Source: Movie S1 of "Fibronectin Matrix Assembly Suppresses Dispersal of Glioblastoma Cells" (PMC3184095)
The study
The authors grow human glioblastoma cell lines as three-dimensional aggregates in hanging drops, place single aggregates on a solid substrate and measure their diameter over time. They ask whether the cells' ability to assemble fibronectin into a matrix, which can be altered with drugs such as dexamethasone, affects how the aggregates behave.

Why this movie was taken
It is the untreated condition, to be compared with a drug-treated one in another movie. A single aggregate of U87-MG cells sits on tissue culture plastic in complete CO2-independent medium, on the heated stage of an inverted microscope. Greyscale transmitted light, one panel, no fluorescent marker. The methods allow 15 min for the aggregate to adhere before imaging; images were then taken every 5 min for 8 h. No clock or scale bar is visible in the frames supplied. The file has more distinct frames than this interval predicts, so the time per frame is uncertain.

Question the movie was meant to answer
What happens to the shape and extent of an untreated aggregate on plastic over time, and how are the cells at its edge arranged relative to one another?

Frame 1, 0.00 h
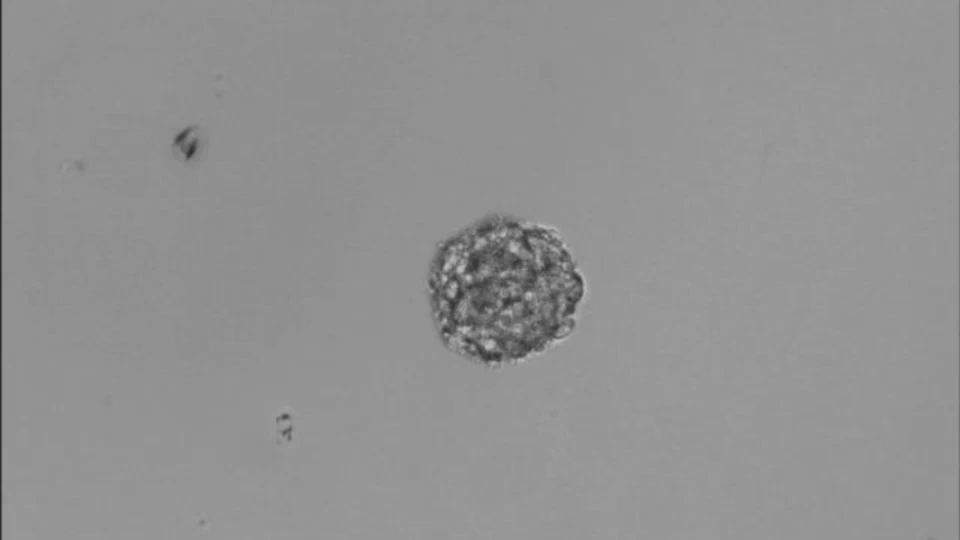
The system is a small model tumour: U87-MG glioblastoma cells that gathered in a hanging drop and now hold together as a compact, near-spherical aggregate. Work on such aggregates shows that cohesion can come from cadherin contacts and from fibronectin, which cells bind through integrins (mainly α5β1) and pull into fibrils by actomyosin contraction, tying neighbours together. On plastic, the same cells can also use integrins to grip adsorbed serum proteins and their own secreted matrix. The aggregate's behaviour therefore depends on a contest between cell–cell or cell–matrix cohesion, which keeps it rounded, and traction on the substrate, which draws cells outward. This untreated run gives the baseline against which a drug-altered matrix can be judged; fibronectin itself is not visible here.

At the start cohesion dominates. The cells are packed so densely that they scatter light into a mottled mass with few traceable boundaries, and the outline is close to circular. A few rounded cells bulge from the rim, but none has extended a visible lamella or left for the bare plastic around it. The aggregate has probably made only limited basal contacts in its 15 minutes of settling, though its underside cannot be seen separately from this view.

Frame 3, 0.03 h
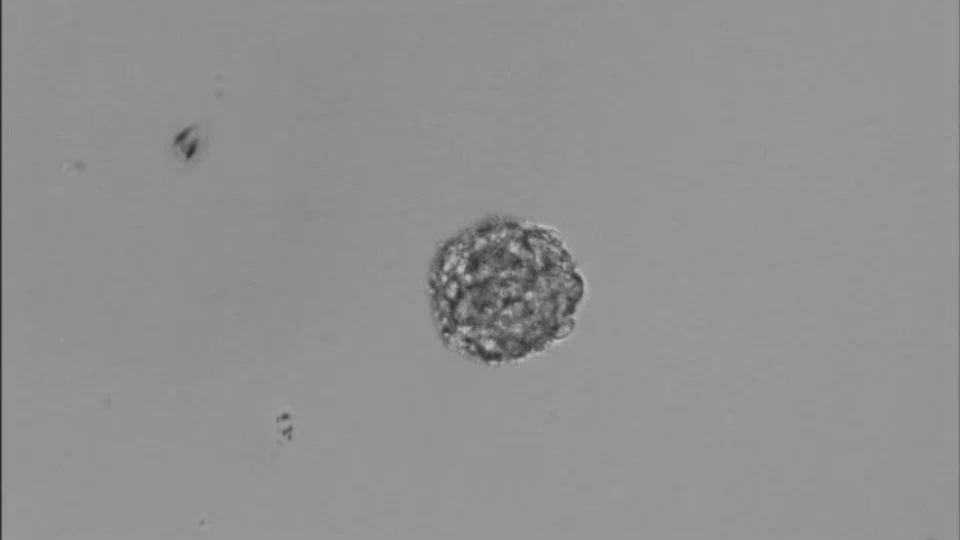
The aggregate shows no change because this view is still almost entirely the first recorded image: the cells were photographed about every 5 min, and the file fades each image into the next. The rounded mass, the bulging rim cells and the absence of any lamella on the plastic therefore repeat the starting state and are not a second observation of it. This stillness cannot tell us whether the aggregate is attached, rolling or active at its surface. Even a full 5 min would be short for cells to mature integrin adhesions, reorganise their actin and pull themselves outward against their neighbours, so cohesion is still probably holding the mass round while the first basal contacts form out of sight.

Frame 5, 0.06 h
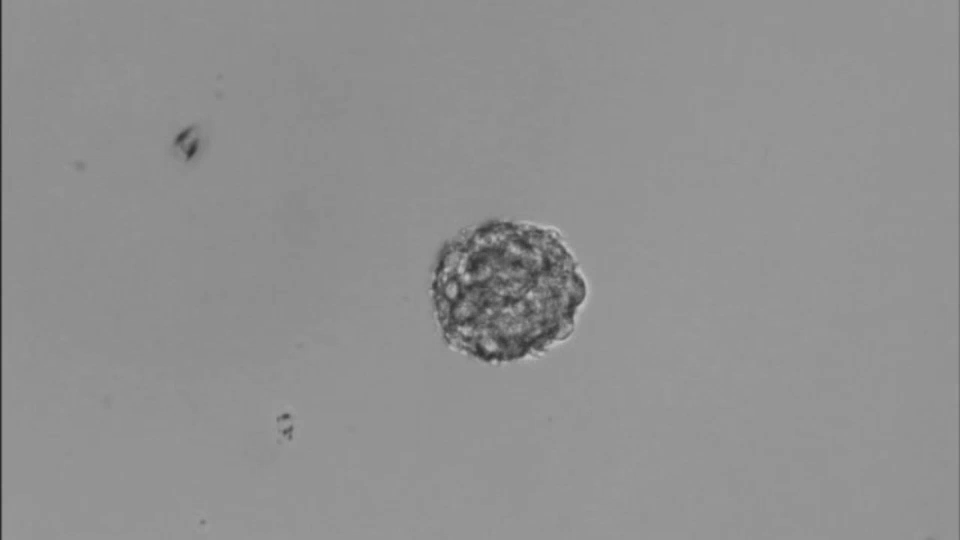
The aggregate still holds together as a compact body about 5 min into the recording, with no sign yet that traction on the plastic is changing its extent. Its overall diameter is unchanged, and it has not moved relative to fixed marks on the dish. That fits early attachment underneath, although a body simply resting in still medium would look the same.

At the rim, the rounded bulging cells remain proud of their neighbours, and only the crevice between two of them looks shallower. Such cells probably hold fewer neighbour contacts than those packed inside, so their own cortical tension keeps them round; the shallower crevice may mean that they are enlarging a shared contact. The mottled texture and the fine fringe also look different, but the marks on the dish have softened at the same time, so a small focus change could account for much of this. No lamella has formed.

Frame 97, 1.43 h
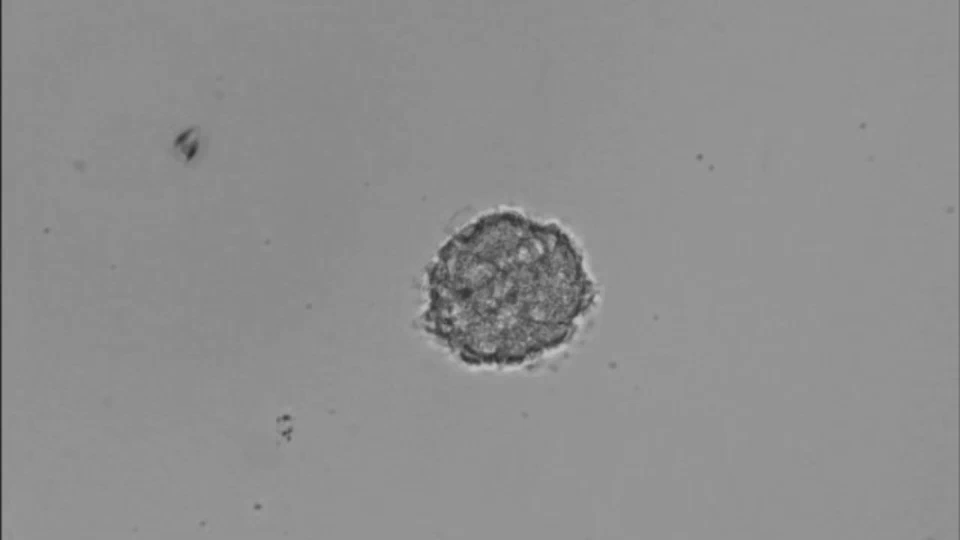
The aggregate has begun to engage the plastic and spread while its cells stay together. Its dense mass is roughly 10% wider than before, and with the new fringe the whole is about 15% larger in diameter. Short, spiky protrusions ring much of the rim, appearing from about 0.9 h, and one thin, translucent veil reaches past the dense edge. Cells at the base are probably polymerising actin into lamellipodia and filopodia, and new integrin adhesions would let them pull against cohesion. The protrusions are still short and every cell remains joined to the mass, so cohesion is yielding only slightly.

The large bulging cells sink into the outline one after another before the protrusions spread: one is nearly flush by about 0.4 h, and its neighbour stays round until about 0.6 h and then disappears. They were probably drawn in as they enlarged contacts with neighbours under cortical actomyosin tension, smoothing the aggregate's surface. The interior also looks more even, as the first flattening might produce, but the aggregate's height is not seen, so flattening remains a guess. The protrusions are firmer evidence of attachment.

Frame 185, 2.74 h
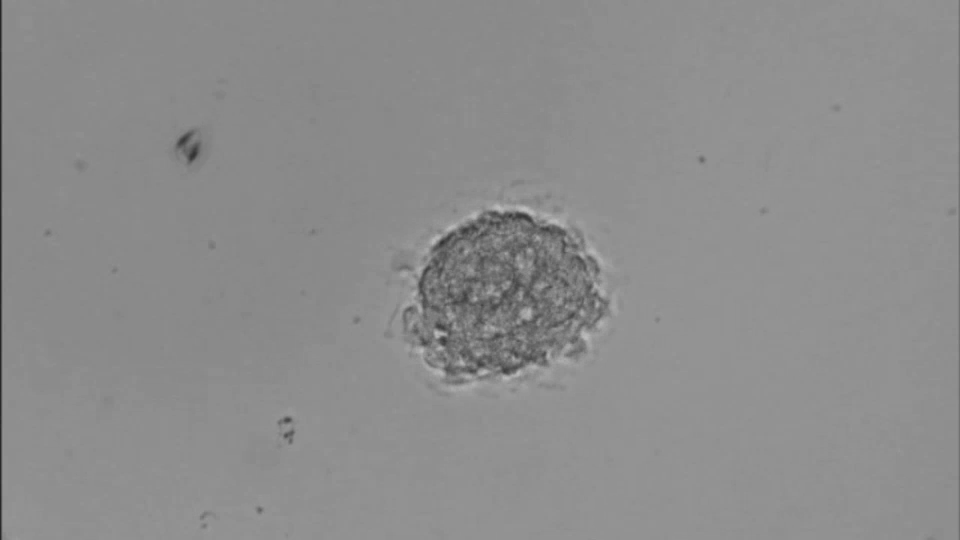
The aggregate is now clearly spreading, and traction on the plastic is gaining on cohesion. Its dense mass is roughly 15–20% wider and about 10% taller than in the previous frame. U87-MG cells take about a day or more to double in culture, so redistribution of existing cells, probably with some flattening, explains this better than proliferation.

Spreading is uneven: one side has hardly advanced, while the opposite side and flanks have moved out and broken into lobes, where individual edge cells can be told apart. These cells still abut one another and the mass, and none has left. Faint, thin veils now lie beyond the dense rim around much of the perimeter, including the side that has barely moved, so basal cells are probably extending actin-driven lamellae there too. A pointed edge cell becomes blunter late in the interval, suggesting that protrusions can pull back when adhesion fails or neighbours' tension wins. The wider spread strengthens the earlier case for attachment, since focus alone would not produce such lobes.

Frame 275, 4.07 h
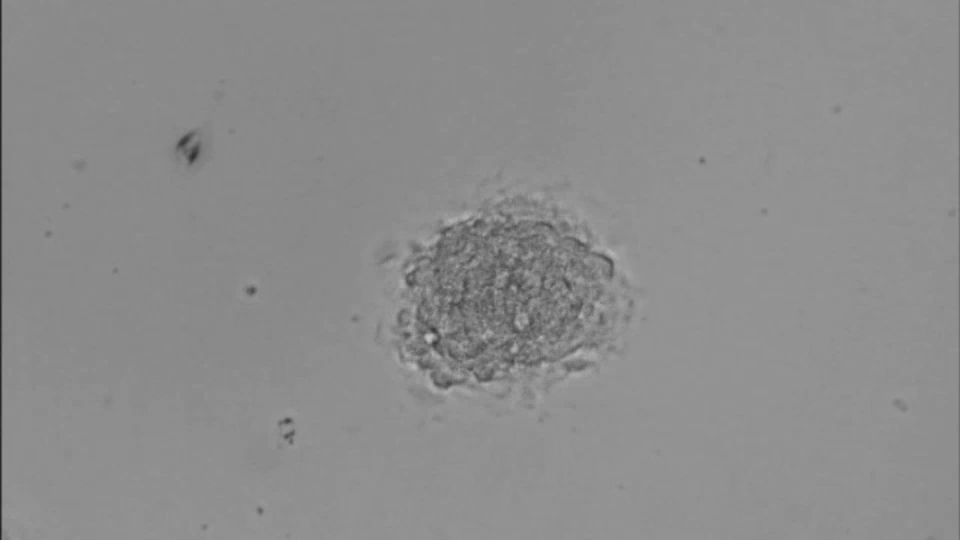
The aggregate is flattening into a thick central mound ringed by a skirt of spread cells, so traction on the plastic continues to gain on cohesion. The visible mound is a little over 10% wider but hardly taller in the plane of view, and mound and skirt together are about 11% larger in diameter. The mound transmits more light, letting individual cells show where the mass was nearly opaque. That fits a thinner pile of cells; fixed marks on the dish stay as sharp as before, so defocus is unlikely to explain it.

The skirt now surrounds almost the whole perimeter, including the side that had lagged. Where the dense edge has drawn back slightly, thin material reaches well beyond it, as expected if basal cells crawl out from underneath and those above settle. On one flank, small bodies lie within the skirt and an elongated cell lies along the mound's edge; these are probably spreading cells still linked by thin lamellae, since none is clearly isolated on open plastic. A small dense body on another flank has crept outward, and a faint veil arcs ahead of it during the interval, so it is probably the thick part of one flat cell. Edge cells therefore seem to advance largely as a connected sheet, perhaps held by cadherins or shared fibronectin, neither of which is visible here.

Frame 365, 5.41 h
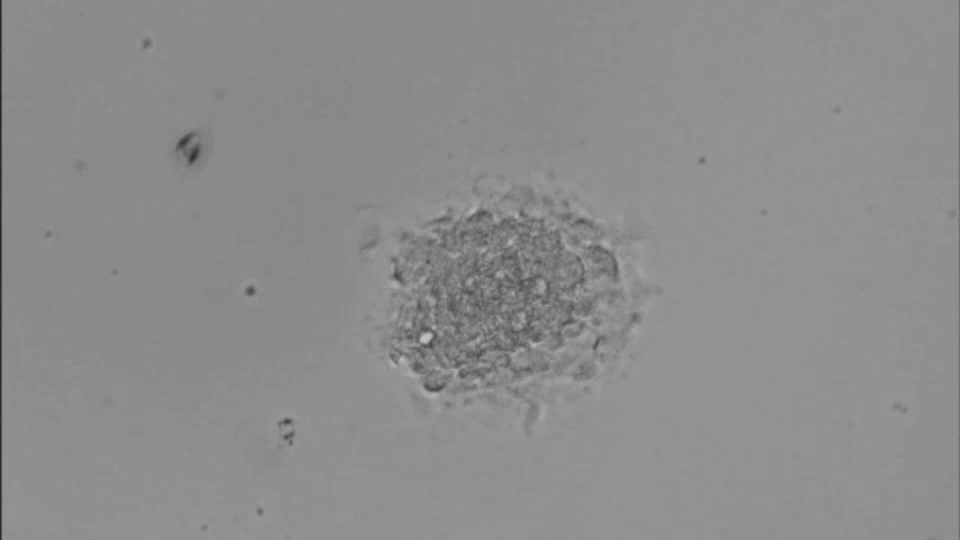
The aggregate is turning from a mound with a thin fringe into a spreading colony, as cells move out of the dense mass into the skirt. The whole is roughly 8% larger in diameter, while the darkest core has contracted and its border has become scalloped. Broad, translucent cells now lie around it, especially on the flank where one bulging cell has become a wide, smooth-edged dome. Cells probably gain the plastic as integrin-anchored lamellae pull them past their neighbours, thinning the pile.

One rim cell swells into a smooth, refractile sphere at about 4.7 h, holds that shape for roughly 10–15 min, and by 5.0 h has collapsed into a ruffled, granular form. This could be mitotic rounding, or a giant bleb in which cortical tension briefly failed to hold the membrane; no daughter cells can be made out.

Most edge cells still abut or overlap, but their arrangement is loosening. One elongated cell or process points radially outward and keeps extending, as a polarised leader would. On another side, a small dense body keeps creeping outward. A gap seems to separate it from the mound at the end, but at about 4.7 h a thin veil curves around its outer side, so it is more likely the thick part of a flat, attached cell than an escaping one. Cohesion still holds most of the sheet.

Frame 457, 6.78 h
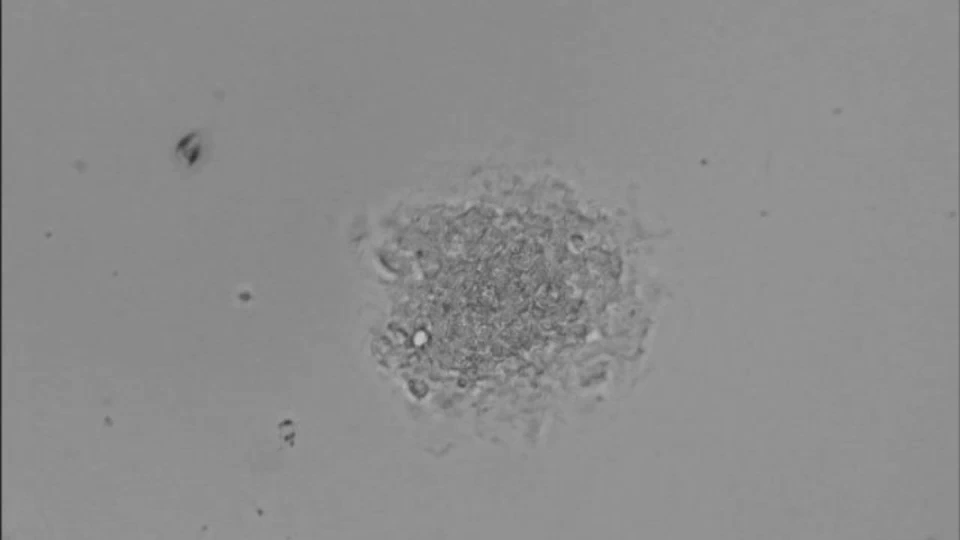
The aggregate keeps flattening into a colony, and the division between mound and skirt is fading. The colony is about 9% larger in diameter, yet the mound has become paler and more even, with its scalloped border blending into the skirt. Fixed marks on the dish remain as sharp as before, so this paling is probably real thinning, as cells slide down from the pile while basal neighbours pull outward. The broad cell that bulged from one flank keeps only a faint outline, which fits its flattening into the sheet.

The edge cells advance mainly in company. On the flank that spread early and has since slowed, rounded cells are still carried outward with the rim. The radial process keeps moving outward while thin material fills in around it, so it is less distinct and leads the sheet by less. The small dense body also continues outward, more slowly than before, and the rim beside it advances at a similar pace, which weakens any reading of it as an escaping cell. No cell is clearly migrating alone, so cohesion probably still restrains dispersal, even as the edge becomes ragged with small gaps between cells.

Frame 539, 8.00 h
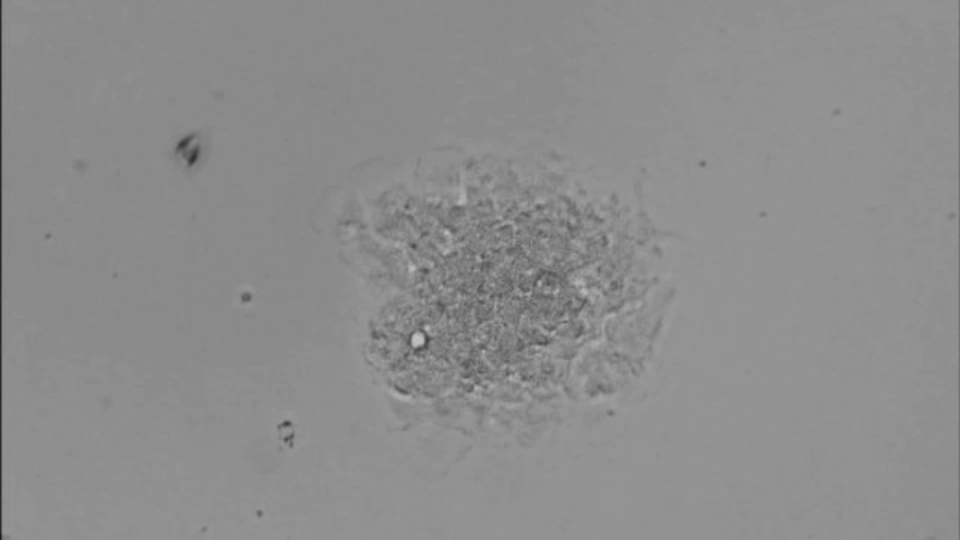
The aggregate ends the run as a flattened, irregular colony, because its basal cells keep gaining plastic faster than cohesion can pull them back. The colony is about 7% larger in diameter, and the mound has paled further and grades into the skirt so smoothly that its own edge is hard to place. Most rounded cells on the slower flank no longer stand out; there, one lobe has a smooth rim and another has spread into a broad veil, with a notch between them. This fits cells flattening as integrin adhesions mature and actin pushes lamellae forward. One highly refractile round body stays near that flank, almost fixed in place, and could be a dying cell or a fluid-filled vacuole or cavity.

The outlying small body has been carried further outward at the edge of the broad veil, as the thick part of a spread cell would be. On the opposite flank, large flat cells meet along visible seams, whereas elsewhere the edge is ragged, with narrow processes and a bright radial cleft that opens from about 7 h. Neighbours therefore probably keep partial contacts while pulling apart locally. No cell is clearly isolated, so this movie shows spreading and loosening, but not completed dispersal.

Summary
This U87-MG aggregate behaves like a cohesive cell mass wetting a surface: cell–cell and cell–matrix bonds hold it together, while basal cells probably use integrins and actin-driven protrusion to pull it onto the plastic. At 0 h cohesion dominates, and the cells form a compact, rounded body with no visible lamella. Bulging rim cells sink into the outline within the first 0.7 h, protrusions appear from about 0.9 h, and by 1.43 h they ring the rim of a body about 15% larger in diameter. Spreading is fastest between about 1.5 and 3 h: at 2.74 h the dense mass is about a third wider than at the start, with lobes and faint veils outside it. By 4.07 h thin material forms a nearly complete skirt. At 5.41 h broad, translucent cells surround a scalloped core. By 8 h the mound grades into an irregular colony about 1.9 times the original diameter, covering roughly 3.6 times the area. Eight hours is too short for division to explain this, so existing cells have probably redistributed and flattened. The distinct images number about 97, as 5-min intervals over 8 h predict, so the labelled times are sound; views between them are blends.

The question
The run labelled untreated spreads and flattens on plastic, nearly doubling its overall diameter; comparing 0.00, 2.74, 5.41 and 8.00 h shows this clearly, though the faint skirt makes the exact boundary uncertain. The edge arrangement is answered only partly. Edge cells mostly abut or overlap and advance as a sheet, but they do not keep a smooth, tight border: at 5.41 h they form a scalloped, uneven rim, and at 8.00 h seams, narrow processes, a notch and a cleft mark loosened contacts. No cell has clearly detached. Transmitted light cannot show junctions or fibronectin.

The companion run labelled dexamethasone-treated loosens far more: by 4.07 h it is about 2.1 times its starting diameter, against 1.5 here, and by the later frames separate round and spindle-shaped cells lie on bare plastic. Work on glioblastoma reports the opposite, with dexamethasone restoring fibronectin matrix, raising cohesion and limiting dispersal, including in U87-MG (PMC5855794). One aggregate per condition cannot say whether the files are exchanged or these runs are atypical, so the treatment label should be checked before this movie is used as the baseline.

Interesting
First, thin material travels outward ahead of the dense edge from about 2–3 h, while some bands inside the mound hold nearly still late in the run. Edge cells may lead while inner cells follow passively, much as a cell monolayer forms a precursor film around aggregates spreading on fibronectin (PMC5691206). I am moderately sure of the pattern, less of the cause; sparse nuclear labelling, confocal tracking and traction microscopy would test it.

Second, spreading is uneven, yet the colony's centre hardly moves relative to the dish. Local differences in adhesion or matrix may set which sectors lead, without an overall polarity. I am fairly sure of the unevenness; live fibronectin and paxillin imaging, or micropatterned substrates, could test this.

Third, a highly refractile round body appears at about 2 h and can be followed to 8.00 h, drifting only slowly and enlarging several-fold in area. It is too long-lived for ordinary mitosis, and steady growth fits a fluid-filled vacuole or cavity better than a shrinking dying cell. I am sure it persists but not what it is; a viability dye, a histone reporter and a fluid-phase tracer would help. Near it, a rim cell briefly swells into a sphere at about 4.7 h and collapses, perhaps a mitotic rounding or a giant bleb.

